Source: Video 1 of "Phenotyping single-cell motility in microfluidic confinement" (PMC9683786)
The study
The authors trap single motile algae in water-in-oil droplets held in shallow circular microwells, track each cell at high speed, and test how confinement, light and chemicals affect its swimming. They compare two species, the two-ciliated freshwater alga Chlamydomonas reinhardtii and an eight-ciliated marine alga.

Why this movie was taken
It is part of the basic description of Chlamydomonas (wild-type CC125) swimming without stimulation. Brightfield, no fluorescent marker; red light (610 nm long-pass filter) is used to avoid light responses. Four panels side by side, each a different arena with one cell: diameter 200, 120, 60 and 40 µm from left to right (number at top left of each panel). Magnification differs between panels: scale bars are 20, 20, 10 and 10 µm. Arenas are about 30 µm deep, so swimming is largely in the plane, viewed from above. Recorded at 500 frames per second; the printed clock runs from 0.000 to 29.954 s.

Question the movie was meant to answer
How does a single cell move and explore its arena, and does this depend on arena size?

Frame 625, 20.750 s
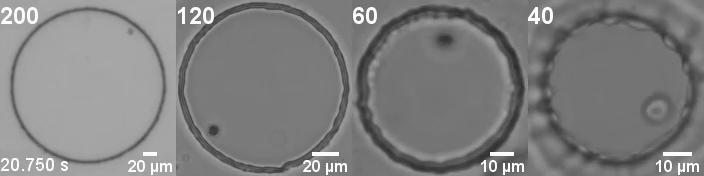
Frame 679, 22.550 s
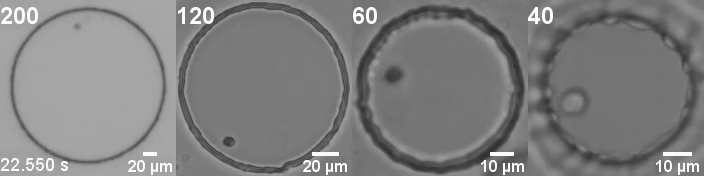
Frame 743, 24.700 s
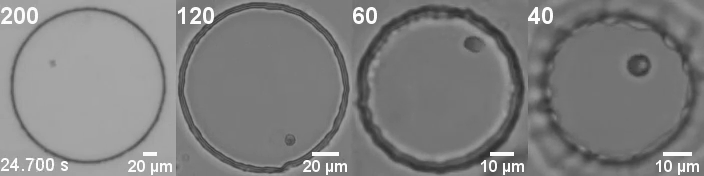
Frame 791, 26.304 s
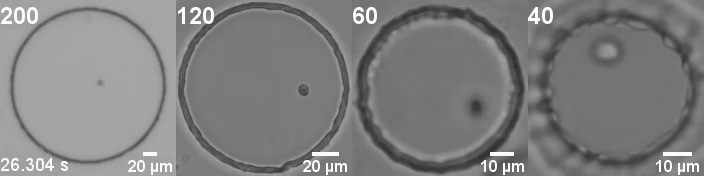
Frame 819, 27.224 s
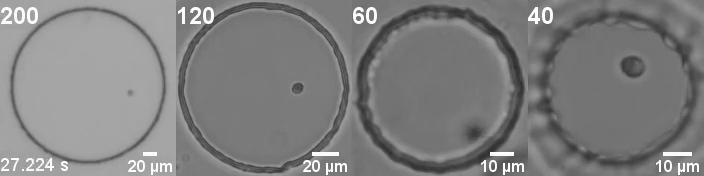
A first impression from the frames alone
A near head-on collision precedes a lasting change from steady swimming to stop-and-go swimming. Seen: this cell swims steadily at about 50 µm/s until it meets the wall at 20.35 s. My earlier tracking put it below 25 µm/s for about 1% of the time before that and about 65% afterwards, with full-speed runs at 50-60 µm/s in between. One slow spell (26-27.3 s) lies about 30 µm from the wall, so continued side-wall contact cannot explain it. Known: mechanical stimulation of Chlamydomonas can cause calcium-linked irregular beating. Inference: the collision may have left the motor control in an altered state for at least 9 s, much longer than a brief avoidance response. It is one event in one cell, so coincidence is possible.

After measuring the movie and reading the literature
Alga turns stop-and-go after a wall encounter
One swimming alga (1 of 1 cell in its arena, once) changed abruptly from steady cruising to stop-and-go swimming as it met the wall almost head-on, but nothing measured here shows that the wall caused the change, and similar slow spells are part of normal swimming in this species.

What could not be tested comes first. This is one switch in one cell; cilia are not resolved, and the cell makes no second arrival as steep. Whether the wall caused the change is therefore open.

The change itself is real. The cell in the 120 µm arena never fell below 25 µm/s in the smoothed track for 20 s. Approaching the wall nearly head-on, it slowed within about 0.4 s, and for the remaining 9.6 s it was slow 63% of the time, in four bouts of 1.1-1.9 s separated by full-speed runs. Smoothing and clock checks do not remove it. One bout lies over 30 µm from the side wall at nearly steady focus, so neither lasting side-wall contact nor vertical swimming explains all four.

A lasting collision-induced state is not supported. Two of four bouts had no steep arrival before them. The cell had already abandoned wall-circling about 5 s earlier, and a previous crossing that neared the wall at 69 degrees, turning to 47 by r = 43.5 µm, brought no slow spell. In the other larger-arena tracks, 0 of 26 steep arrivals were followed by a bout of half a second or more; but those cells almost never pause, so this shows only that steep arrival is not sufficient there. In the small arenas, where slow spells are common, they follow steep arrivals no more than any other time: 4 of 8 against a base of 0.58, and 4 of 6 against 0.64.

The bouts resemble the paper's tumbles: slow, with reorientation, between runs. The authors report 41% tumbling, mean 0.88 s, in red-light 120 µm arenas, runs beyond 60 s, and tumble probability that varies by cell and minute.

Several results go against this ordinary reading. All four bouts exceed the published mean tumble. A memoryless model makes so sharp a break uncommon, 1.2-3.2% of 30 s windows, and this exact order 0.14%. Some individual arrivals were followed by more slow time, for example 0.04 to 0.50 in the 200 µm panel. The paper's pooled histogram also shows low speeds dense at the outermost radii, so a short wall-linked pause is plausible; calcium-linked irregular beating at walls is reported in squeezed cells. Held cells recover from fluid impulses in about 20 beats.

I give spontaneous switching 0.55, a wall-triggered first pause 0.27 and a lasting collision-induced state 0.08. Aligning the authors' hour-long tracks to wall arrivals would decide it.

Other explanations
Probabilities exclusive. (1) Ciliary contact triggered the first pause only; later bouts spontaneous: 0.27. For: timing, this cell's steepest arrival. Against: slowing already under way at r 37-40 µm; no excess after steep arrivals elsewhere. The 40 deg arrival at 28.3 s, followed by bout 4, may also fit. (2) Collision-caused state lasting at least 9 s: 0.08. For: 0 to 63% switch; all four bouts in the last third (0.01 under uniform placement, post hoc). Against: full-speed runs return, route had already changed, no repeat; held CR cells recover from fluid impulses in about 20 beats, a different stimulus. (3) Roof/floor contact or vertical swimming accounting for most bouts: 0.08. For: dark steady focus in bout 1 and dark focus in bout 4. Against: same focus at full speed earlier; bout 3 mid-focus. (4) Tracking or editing artefact: 0.02.

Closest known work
PMC9683786 (source; passages and figures opened) is nearest: same states, arena and light; differs in not testing wall arrival as a trigger. PMC3973360 (passages opened): stochastic loss of synchrony in held CR, most cells synchronised over 20 s, some slipping often; not wall-triggered. PMC7616081 (passages opened): recovery from fluid impulses in about 20 beats, with calcium and loss of synchrony considered; held cells, not wall contact. PMC8758135 (passages opened): paddling beat attributed to calcium-mediated mechanosensitive shock at walls of 10 µm chambers; asynchronous beating also typical in 30 µm confinement; continuous contact rather than one collision. PMC10206458 (passages opened): Paramecium contact triggers avoidance about 10% of the time, some delayed about 150 ms; no lasting state in passages read. Left as new: only the untested suggestion of a seconds-long after-effect of one wall contact.

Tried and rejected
Spliced/repeated frames, clock irregularity and smoothing: rejected. Arguing from 23 arrivals without a pause over 0.40 s: downgraded, since a check shows those tracks rarely pause at all. Results against my reading: a 200 µm arrival at 4.10 s rose from 0.04 to 0.50 slow over 3 s, a 60 µm one at 24.03 s from 0.36 to 0.80, the focal 28.31 s one from 0.44 to 0.86, and a video 3 one at 29.15 s from 0.02 to 0.38, truncated; video 3 (40 min) at 6.9 s went from 0 to 0.25 at half-median over 5 s. The 60/40 µm tracks have poor out-of-focus contrast. The 200 µm panel's fitted radius is 85 µm by scale bar against 100 nominal; rescaling kept 5 steep arrivals and 0 bouts. Searches (17-19, 23-26, 34-35) found no CR paper on a lasting post-collision state; Polin 2009, Kantsler 2013, Fujiu 2011 not opened.

